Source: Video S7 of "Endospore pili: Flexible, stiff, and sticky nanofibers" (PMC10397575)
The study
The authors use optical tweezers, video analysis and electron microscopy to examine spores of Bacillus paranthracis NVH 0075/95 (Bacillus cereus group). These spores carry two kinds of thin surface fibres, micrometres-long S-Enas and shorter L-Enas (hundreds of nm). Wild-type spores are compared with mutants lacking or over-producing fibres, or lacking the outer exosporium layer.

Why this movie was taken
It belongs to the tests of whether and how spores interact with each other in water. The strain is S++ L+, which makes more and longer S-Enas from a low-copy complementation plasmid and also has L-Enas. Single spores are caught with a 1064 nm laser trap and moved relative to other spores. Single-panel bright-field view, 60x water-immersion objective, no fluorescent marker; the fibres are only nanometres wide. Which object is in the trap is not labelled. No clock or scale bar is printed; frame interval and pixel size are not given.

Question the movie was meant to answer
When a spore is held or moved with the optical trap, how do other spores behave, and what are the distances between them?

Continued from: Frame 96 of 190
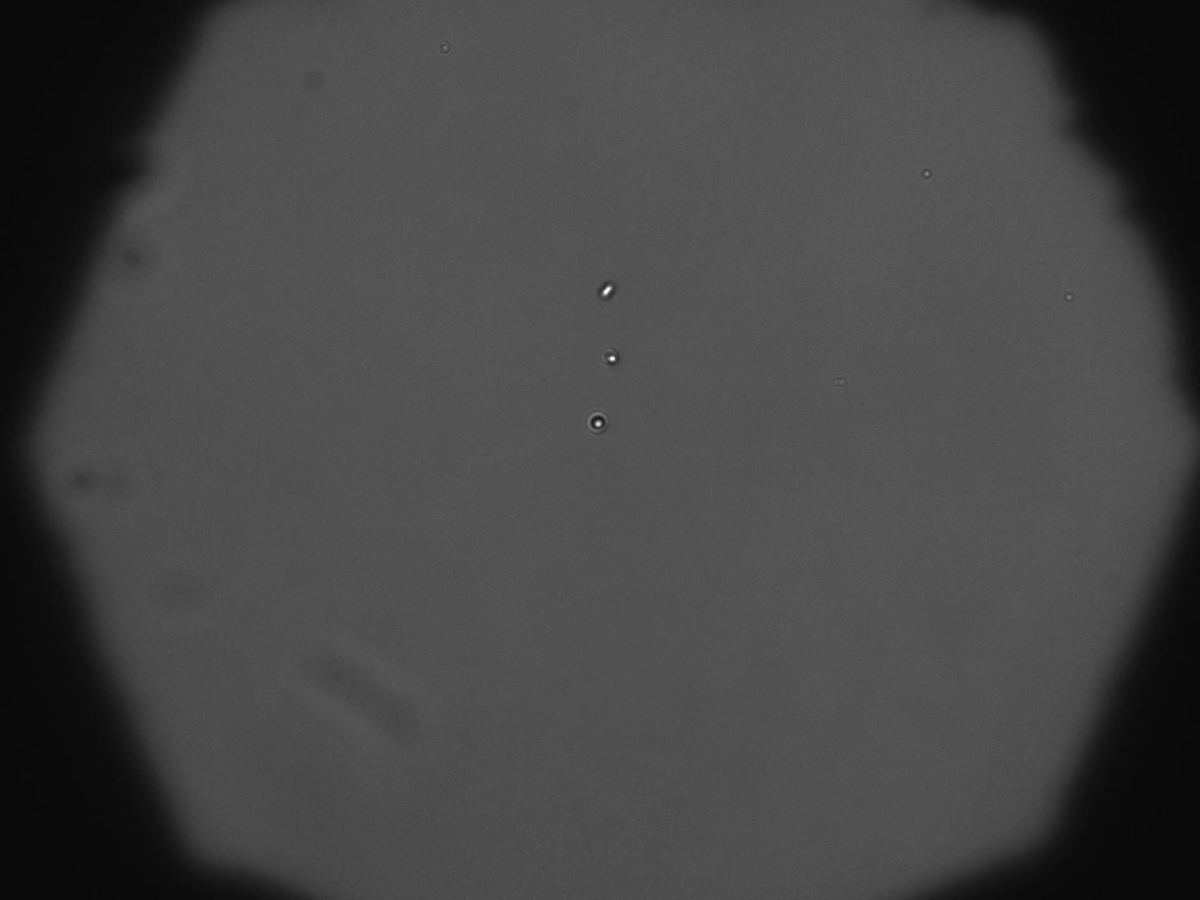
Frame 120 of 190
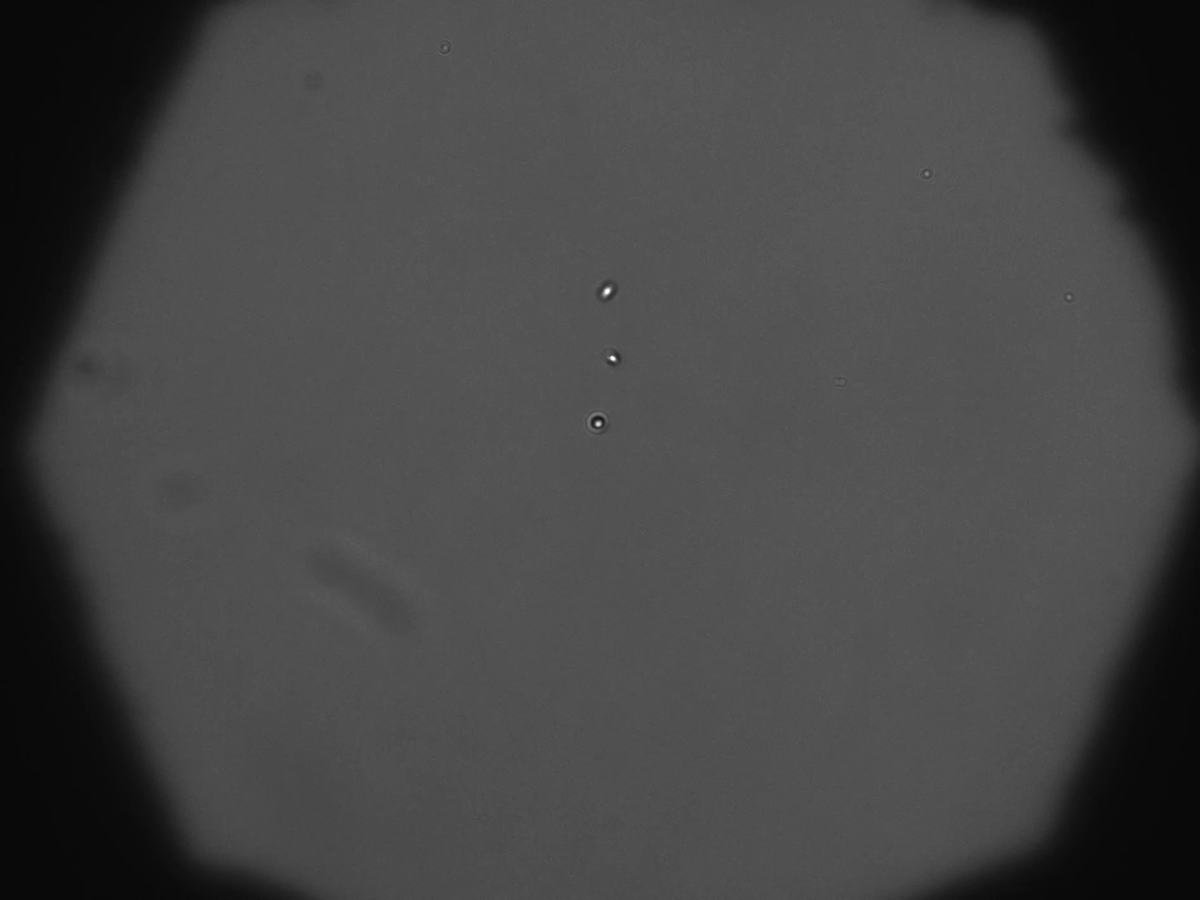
The tethered row holds its length over the longest run of frames so far, so its links carry sustained drag without continuing to give. Background objects advance at a nearly constant pace by about 1.6 neighbour gaps, most of the row's length, while the held spore stays put. Apart from small wavering, neither companion moves farther downstream, and both gaps and the kink persist.

The slow straightening suggested in the last note did not continue, yet the small extra length has not been lost either. A little slack that has now been used up explains that better than a passing thermal fluctuation. A fibre or attachment slipping steadily under this load should have lengthened the row over this longer interval. The links therefore behave like durable tethers, as expected of Ena fibres, although the fibres themselves remain unseen.

The middle spore's bright spot is again slightly elongated, at a different angle from the far spore's, consistent with further rocking about its attachment. Serial and separate links remain unresolved.

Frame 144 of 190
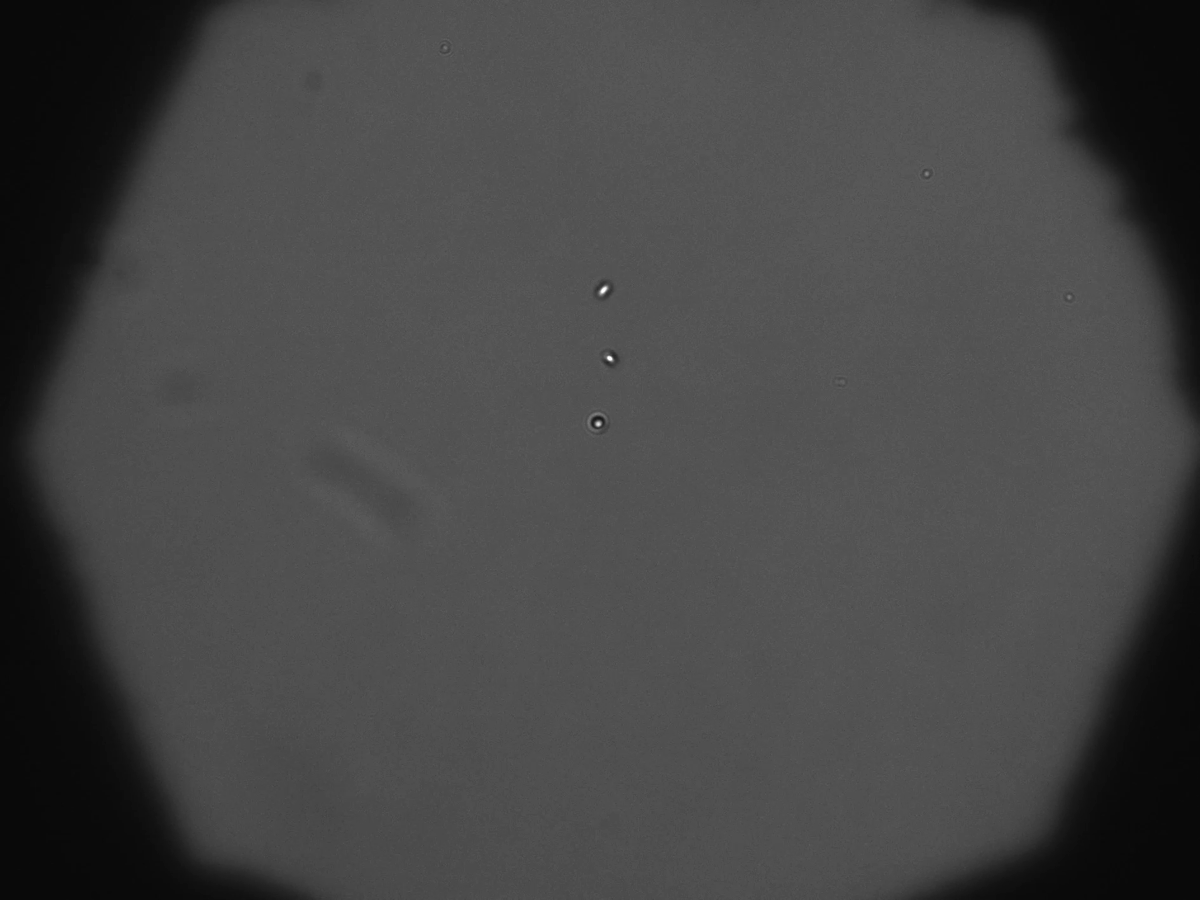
The tethered row keeps its length under sustained drag, but it pivots a little further about the held spore toward the flow line. Background objects advance at nearly constant pace by about 1.6 neighbour gaps, while the held spore stays put and neither companion moves measurably downstream. Mostly early in the interval, both companions shift sideways by a similar small amount, a fraction of a spore width, and then waver around the new position.

The first link has therefore turned by only a few degrees, while the middle-to-far link has kept its direction. This repeats the equal shift seen around frame 70 and slightly favours a serial chain, with the far spore carried by the middle one, although thermal wandering could still produce it. The kink is almost unchanged, so stiff fibres or off-centre attachments probably keep the chain from straightening fully.

The middle spore's bright spot is now clearly elongated and tilted opposite to the far spore's, so the two probably turn independently about their attachments.

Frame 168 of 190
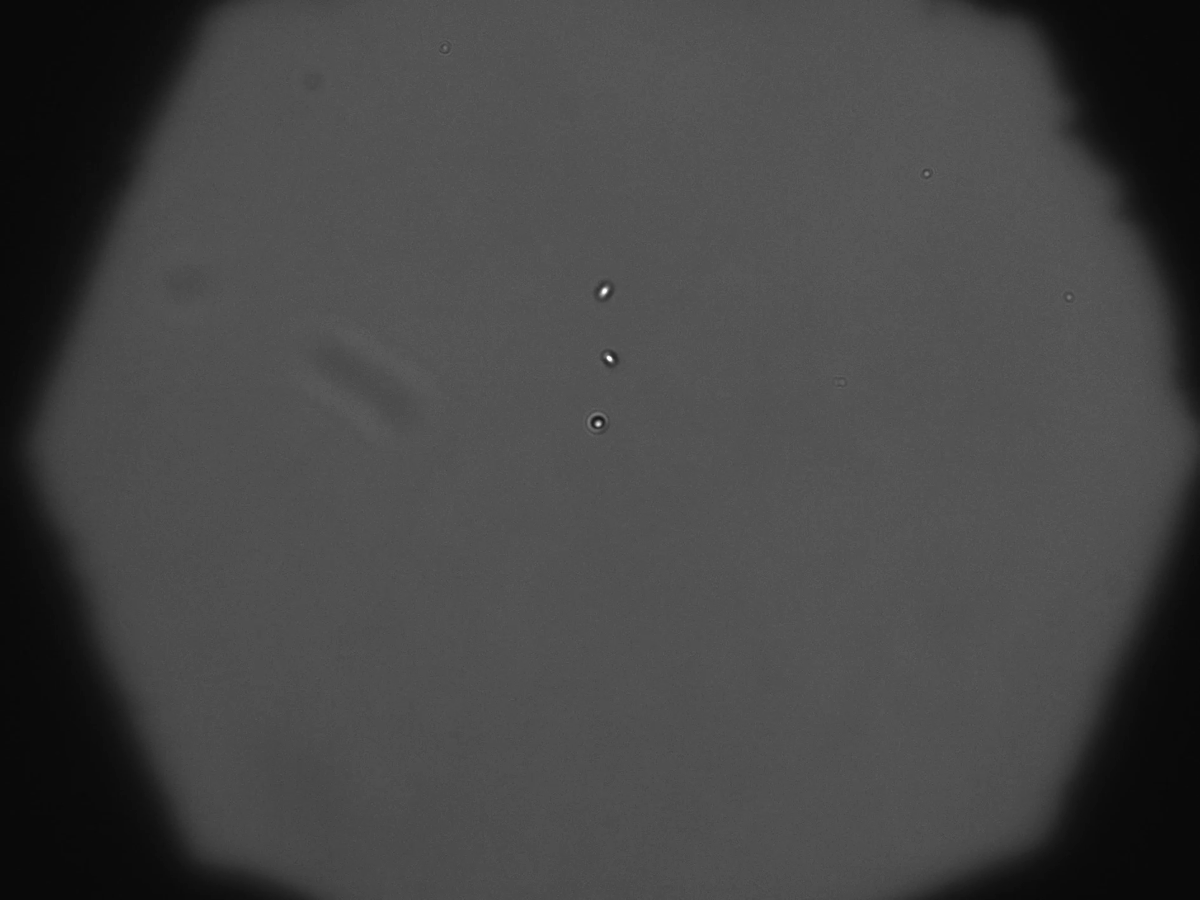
The tethered row has settled into a stationary balance, its links holding both length and angle under steady drag. Background objects advance evenly by another 1.5 neighbour gaps, while the held spore stays put and neither companion moves measurably downstream or sideways. The small pivot at frame 144 has stopped, so the row is no longer turning gradually toward the flow line, and the equal shift seen then remains weak support for a serial chain.

Since the flow resumed, the background has travelled about eight neighbour gaps in total, roughly four times the row's length, without freeing either companion. If the water moves with the background, free spores should have been carried away long ago, which strongly favours a lasting physical link, most likely S-Enas.

The kink persists too, as expected if stiff fibres or off-centre attachments set it. The middle and far spores are still tilted opposite ways, so their attachments may also favour certain orientations, although earlier rocking shows that the middle one is not locked.

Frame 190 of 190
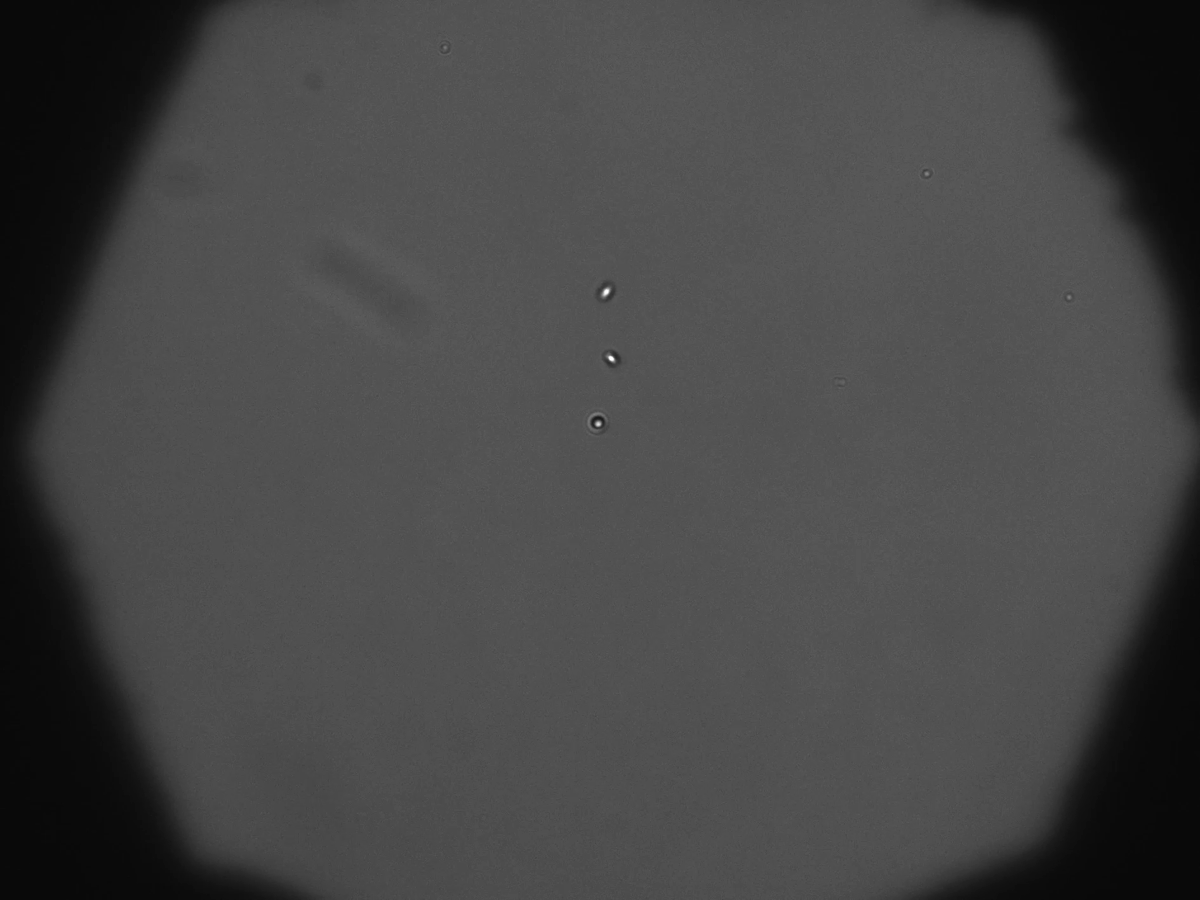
The tethered row ends the movie in the same balance, with its links carrying the companions' drag without slipping or lengthening. Background objects advance evenly by another 1.5 neighbour gaps, while the held spore stays put and both companions keep their distances from it. Between about frames 177 and 187 both companions swing together sideways, away from the flow line, by an amount similar to the earlier shifts toward it. The row's angle therefore wanders both ways while its length holds, probably from thermal motion rather than steady alignment. The kink and the opposite tilts of the middle and far spores persist.

The answer here is that moving one spore relative to the water makes two others follow at roughly four and eight spore lengths. With spores typically 1.5–2 µm long, each gap is probably 6–8 µm. That exceeds the trap's usual reach and the reported L-Ena length of 0.2–1.6 µm; wild-type S-Enas are given as 0.4–1.2 µm (PMC12628813). The extra-long S-Enas of this strain are therefore the likely bridges, perhaps overlapping or entangled between neighbours, which suits the longer-range spore contact that other work assigns to S-Enas (PMC12628813). L-Enas could still help them stick.

The fibres were never seen, so attributing the link to S-Enas depends on comparison with mutants, and serial versus separate links remains unresolved.

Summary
Dormant *B. paranthracis* spores cannot swim, so neighbours can follow a held spore only if something transmits force between them. Here three spores behave as a linked row. The round spore, probably trapped and end-on, stays fixed while background objects sweep past. The other two pivot about it into line with the relative flow (frames 1–20), with no measurable lengthening. Motion nearly stops around frames 22–40; the row then shortens by about 12%, mostly in the gap beside the held spore (about 15%), and the middle spore moves farther off the row's line. Motion resumes over frames 41–44, four to five times more slowly per frame than early on, and pulls the row out again to about 93% of its first length. From frame 55 the kinked row keeps its length to within a few percent to frame 190, while its angle wanders slightly. Neither companion is lost, although about nine neighbour gaps of background pass after motion resumes. Drag, resisted by the trap through the links, probably sets the row's angle and length. Long S-Enas are the likely links, but they are unseen.

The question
Partly. The behaviour is clear: two spores trail the held one and stay with it (frames 1–20, then 44–190). Centre-to-centre gaps are about four spore lengths each, so the far spore is about eight away. The first gap is about a tenth longer early (frames 1–20) than later (55–190). Without a scale, 6–8 µm per gap is only an estimate from typical spore length. The pivoting and the reversible shortening argue against the companions being stuck to glass. The trapped object is inferred, the water speed is not measured, and no free spore beside the row serves as a control. Video S6, of the same strain, supports the reading: an object stays fixed at nearly the same place in the image, two spores keep station beside it at nearly the same two distances for long stretches, and many other spores pass and leave. The movie cannot identify the fibres or separate serial from independent links.

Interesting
1. The first link changes length with load: longest under fast flow (frames 1–20), shortest when flow stops (around frame 41), intermediate under slower flow (55–190). The second gap changes by only a few percent. A serial chain with a bent fibre or hinged attachment would do this. Confidence in the length change is moderate to high, since the far spore stays well imaged and tilt of the whole row is unlikely to explain it; confidence in the mechanism is low. Step the stage speed up and down while tracking depth.

2. The row is nearly straight at frame 1, slightly kinked by frame 20, and more kinked once the flow stops; the kink persists under the slower flow. Lower tension may be enough to let it form. Off-centre attachments, bent fibres or a separate fibre to the far spore could hold it. The kink is clear; its cause is not. Restore the fast flow, reverse it, cut one link or pull the middle spore with a second trap, then image the same row by electron microscopy.

3. Both companions change appearance repeatedly while keeping their places: the middle spore between dim outline, round and elongated spots, the far spore between narrow and fatter cores. Their attachments may fix distance but allow rocking. Confidence is moderate, since shifts in depth could contribute. Fast depth-resolved tracking, comparing L-Ena-deficient spores, would test whether L-Enas restrict the rotation.

